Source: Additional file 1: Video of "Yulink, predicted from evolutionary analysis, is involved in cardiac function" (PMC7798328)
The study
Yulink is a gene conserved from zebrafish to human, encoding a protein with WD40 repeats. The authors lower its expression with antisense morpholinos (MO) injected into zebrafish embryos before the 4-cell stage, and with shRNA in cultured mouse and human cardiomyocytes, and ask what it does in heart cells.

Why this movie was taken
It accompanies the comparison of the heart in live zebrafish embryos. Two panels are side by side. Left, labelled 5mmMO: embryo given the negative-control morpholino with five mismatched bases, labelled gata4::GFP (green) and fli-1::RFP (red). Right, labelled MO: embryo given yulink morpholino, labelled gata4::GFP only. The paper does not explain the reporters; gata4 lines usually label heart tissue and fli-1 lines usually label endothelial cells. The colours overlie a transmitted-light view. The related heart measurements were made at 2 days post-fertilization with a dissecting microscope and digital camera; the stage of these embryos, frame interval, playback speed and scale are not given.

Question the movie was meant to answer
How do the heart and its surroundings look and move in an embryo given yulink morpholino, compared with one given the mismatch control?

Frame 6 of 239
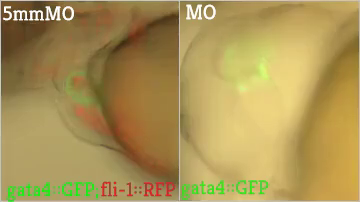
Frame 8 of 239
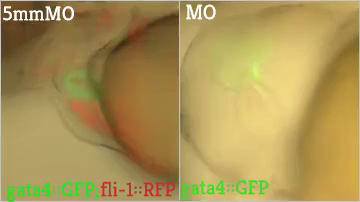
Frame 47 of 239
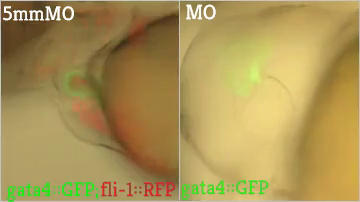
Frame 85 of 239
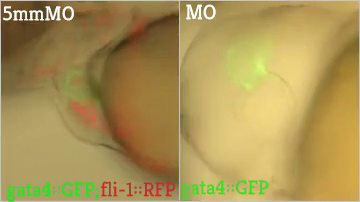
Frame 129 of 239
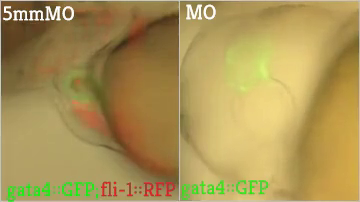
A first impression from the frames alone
The morphant's two rhythms also divide by imaging channel, so an unsynchronised overlay could mimic dissociation. Seen: the slower rhythm is read from the strand, which shows only in transmitted light, and the faster one from gata4::GFP fluorescence. The background says the colours overlie a transmitted-light view but not that both were recorded together. Inference: if the two were filmed one after the other and merged, a small change in heart rate or playback between recordings would make a normally coupled heart appear to slip by one beat. The earlier notes did not consider this, and it is the strongest rival to a conduction defect. Against it, some excursions near 8, 148 and 182 seem to carry fine unlabelled edges with the GFP region, but compression leaves this uncertain.

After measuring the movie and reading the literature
Two heart rhythms come from mismatched film layers
The knockdown fish heart seems to beat with two rhythms because the colour layer and the ordinary-light layer of the video are not in step, and the control fish in the same video shows the same mismatch inside single heart chambers.

What cannot be tested comes first: without the original files I cannot show how the layers were recorded, nor why they differ in rate. What the movie does show is that they are out of step.

In the one morphant embryo a dark strand beside the heart and the green ventricle appear to beat at different rates, 13 against 14 times in 100 distinct exposures. Taken at face value, the ventricle would be uncoupled from its atrium. The first reader suspected that the split follows the imaging layer. It does: everything measured in transmitted light outside the green area repeats every 7.8 exposures, and green at 3 of 3 sites every 7.3.

The key comparison is the ventricle with itself. As it bulges left, transmitted light shows a dark arc and GFP shows its edge moving out to the same place. One exposure must show both. With one automatic rule for all traces, the arc accompanies 13 of 13 strand events but 0 of 6 green bulges that stand apart from a strand event, and 0 of 5 isolated strand events carry a green bulge. That the arc is ventricular wall is inferred from its shape and position.

The control embryo is the independent test. Of 1804 strongly moving pixels, 1489 change colour at one rate and darken at another. Colour gains 2.1 beats on transmitted light, while ventricle and atrium stay locked within each layer. One piece of tissue cannot beat at two rates, so the layers do not share a moment.

Some measurements go against a tidy story. Near the lower green edge, brightness dips with the green rhythm at 2 to 3 of 6 isolated events; bleed, compression or uncovered background may explain it, untested. Over the whole movie the colour layer is faster by similar factors in both embryos (1.076, 1.083), but halves of the movie give 1.04 to 1.14. I therefore withdraw my earlier preference for a fixed frame-interval error; separate takes with a changed heart rate, or uneven timing, fit about as well. Green-ring pixels in the control gave inconsistent rates.

The paper uses the video for slower beating only. Fig. 2c gives single rates per embryo; Figs 3 and 7 show cultured cells. The passages I found do not describe the merge. The slow rate survives in this pair: by transmitted light the morphant runs at 45% of the control. Only comparisons across layers fail. The need to align sequential channels of a beating heart is already known.

Verdict: observation confirmed, overlay explanation supported in 2 of 2 embryos, apparent dissociation an artefact. It is a warning, not new biology.

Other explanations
1. True atrioventricular dissociation in the morphant, about 0.02. For: 13 strand against 14 GFP events, with slip; GFP-locked dimming at the lower edge in 2-3 of 6. Against: dark ventricular outline follows the strand 13/13; control has the same split within one chamber.
2. Single exposure, with the dark outline belonging to atrium or pericardium, about 0.02. For: its identity is inferred. Against: it encloses the GFP region and reaches the same x; it leaves the control (1489/1804 pixels) unexplained.
3. Compression or channel mixing alone, below 0.01. Repeats and chroma blocks exist but would not give a sustained second rate with 0.7-2.1 cycles of slip.
Within the best explanation, not separable here: fixed timing mismatch, about 0.5; heart-rate change between takes or uneven frame timing, about 0.5. For the first: same sign and similar whole-movie ratio in 2/2 embryos. For the second: ratio not constant between halves.

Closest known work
Nearest opened: PMC4263077, review of optically gated beating-heart imaging. Same: fluorescence channels acquired one after the other must be co-registered using image content (it cites Ohn 2012, not opened), and cardiac phases must match. Differs: general method; says nothing of this video. What is left as new is only the diagnosis of this particular overlay.
PMC9969694 (opened by keyword): same gene, blood vessels; no such overlay in the passages read.
PMC6858381 (opening only) and PMC7005164 (opening only): phase-locked and label-free fish heart imaging, general.
Searches for zebrafish atrioventricular dissociation gave no matching case; the search covers open titles and abstracts only.

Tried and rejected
Irregular dropped frames or splices: only regular 2-3-fold repeats, both panels together. Control as a one-rate heart: rejected. Fixed 8% timing factor as the established cause: withdrawn after the half-movie ratios. Red and green as separate takes in the control: green-ring peaks were inconsistent, left open. Strip below the GFP edge as a test: mixed rates, not usable.

